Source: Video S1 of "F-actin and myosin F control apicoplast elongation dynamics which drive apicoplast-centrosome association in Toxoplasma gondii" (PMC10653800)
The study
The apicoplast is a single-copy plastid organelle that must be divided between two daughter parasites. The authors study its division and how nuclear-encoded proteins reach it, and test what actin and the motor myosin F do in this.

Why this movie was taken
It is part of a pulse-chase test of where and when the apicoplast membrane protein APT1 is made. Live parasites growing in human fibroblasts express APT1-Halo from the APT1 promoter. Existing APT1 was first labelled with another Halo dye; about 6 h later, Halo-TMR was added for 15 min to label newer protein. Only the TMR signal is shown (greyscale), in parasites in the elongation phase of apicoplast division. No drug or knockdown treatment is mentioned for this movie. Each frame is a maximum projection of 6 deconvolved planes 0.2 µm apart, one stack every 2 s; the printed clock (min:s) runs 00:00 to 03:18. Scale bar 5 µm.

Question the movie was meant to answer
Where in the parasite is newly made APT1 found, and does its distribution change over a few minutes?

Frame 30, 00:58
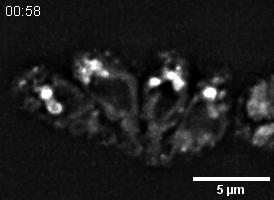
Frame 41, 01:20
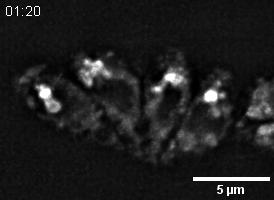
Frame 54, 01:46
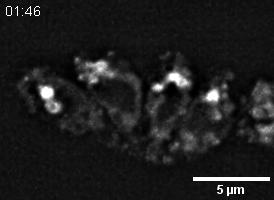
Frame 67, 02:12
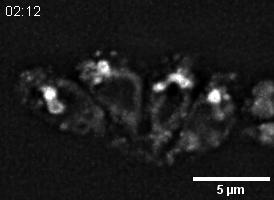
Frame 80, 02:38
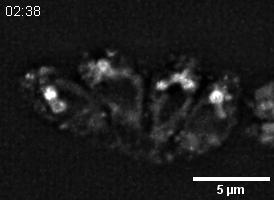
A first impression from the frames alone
A small APT1 body stays beside the plastid for over two minutes without clearly merging or leaving. Seen: a knob on the plastid's flank (00:38) looks like a small separate body from about 00:56. It is round and clear at 01:06-01:30, dimmer around 01:36-01:46, distinct again at 02:12-02:32, and present to the end at nearly the same spacing from the plastid. Known: apicoplast membrane proteins are found on vesicles, and elongating plastids form branches. Inference: a free vesicle should wander or leave, so a fixed spacing points to a tether or an unresolved neck. It could be a docked carrier waiting to deliver, a nascent branch, or a bud leaving the plastid. The knob-then-body order fits outgrowth at least as well as arrival.

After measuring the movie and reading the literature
APT1 spot lingers beside the parasite's plastid
In one dividing Toxoplasma parasite a small spot of newly made plastid-membrane protein stays beside the plastid for over two minutes, but in the paper's other movies such long stays are no commoner beside the plastid than away from it, so it is most likely an ordinary slow vesicle.

During plastid division Toxoplasma makes new APT1, which appears in ER-like membrane, on the plastid and on vesicles nearby. The first reader noticed a small body that seemed parked on the flank of one compact plastid and argued that a fixed spacing means a tether or a hidden neck.

The tests that would settle this (a second colour, photobleaching, original z-stacks) cannot be run, and the main one that could be run came out against the tether. I tracked APT1 puncta in the five untreated or control panels of the other movies. Of 137 tracks near the plastid 7 lasted at least 40 s; of 119 away from it, 12 did. Long stays are therefore common for this protein and not more common beside the plastid. Two near tracks were as tight as about 0.45 µm from the plastid edge, the best lasting 81.5 s in Video S2.

The spot itself is real. A peak sits to the right of the plastid in 72 of 72 frames from 29 to 100, 0.81 µm from its centre. Its position relative to the plastid stays within a small range, although the search window caps that measure. It is one body in one parasite, and whether it is one object is uncertain: at frames 52-55 it dims while a second punctum stands beside it, and automatic tracks of it break. A flank knob is present from about frame 5, earlier than the reader said, and comes and goes.

Is it joined to the plastid? A valley separates the two, no brighter than their overlapping tails, so no neck is detected. Dark ringing from deconvolution is present, so the gap may look deeper than it is. Body and plastid step together in x but not in y. The plastid is saturated early, so delivery cannot be measured.

The best reading is an ordinary APT1 vesicle lying beside the plastid and moving little (about 60%), then a short branch (about 20%), then a succession of puncta (about 15%). What is seen is persistence; attachment, direction and cause are untested.

The source paper uses this same movie in Fig 1F to say that TMR vesicles are seen adjacent to the apicoplast, on another parasite, and reports mostly diffusive motion, without measuring dwell. The nearest opened earlier work places APT1-bearing vesicles very close to or merging with the plastid at this stage. What remains new is only a dwell time for a known kind of vesicle.

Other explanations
1. Short branch or bulb with an unresolved neck or out-of-plane link: about 20%. For: knob precedes body; branches exist (Fig 5A). Against: the valley (89-95) is no brighter than the summed tails (plastid 61-108 off-axis at the same radius, body 82-88 on the outer side), so no neck is detected; a thin one is not excluded.
2. Succession of puncta or ER/vesicle crowding at the site: about 15%. For: frames 52-55 and 16-18, broken tracks and extra peaks in 16 of 72 frames. Against: one location before and after.
3. Bud leaving the plastid: about 4%. For: outward order and slight widening. Against: no old-dye vesicles; such vesicles persist without a plastid. One-dye movie cannot test it.
4. Artefact of display or deconvolution: about 1% for the spot itself. A dark moat could deepen the gap: the off-axis profile falls to 10 at 18-19 px, below a field background of 19, so ringing is present and the valley depth should not be trusted.

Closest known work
Nearest: PMC4219833 (opened at passages): APT1/FtsH1/ATrx1 vesicles near, sometimes merging with, the plastid, prominent in stages 2-4 of plastid division, not derived from it. Same: protein, place, stage. Different: fixed cells, no dwell time. PMC10653800 (source, opened): live APT1 vesicles adjacent to the plastid, mostly diffusive; dwell not measured. PMC3040667 (opened at passages): PI3P vesicles beside the apicoplast, proposed PI3P-dependent fusion; no single-vesicle dwell. Not opened, abstract only: PMC8406237 (SNAREs), PMC13484684 (contact-site proteomics). Left as new: only a dwell time for one spot, 1 body in this movie plus 2 equally tight ones in S2 and S3.

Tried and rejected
Enrichment of long stays near the plastid: came out against. Co-movement with the plastid: x 0.50, y 0.10, so no proof of a link. Uniform tracker on this TMR movie: unusable, because ER texture gives 145 far tracks of 40 s or more in the other three parasites and 52 in the right one, so the count of similar bodies in the other three parasites is untested. Brightness as a test of delivery: plastid saturated. Neck search: no excess, and ringing makes it weak. S5 ethanol tip puncta as docking then fusion: saturated, several puncta, no track of 40 s. Plastid centre failed in frame 99 in a check, refitted in a check.

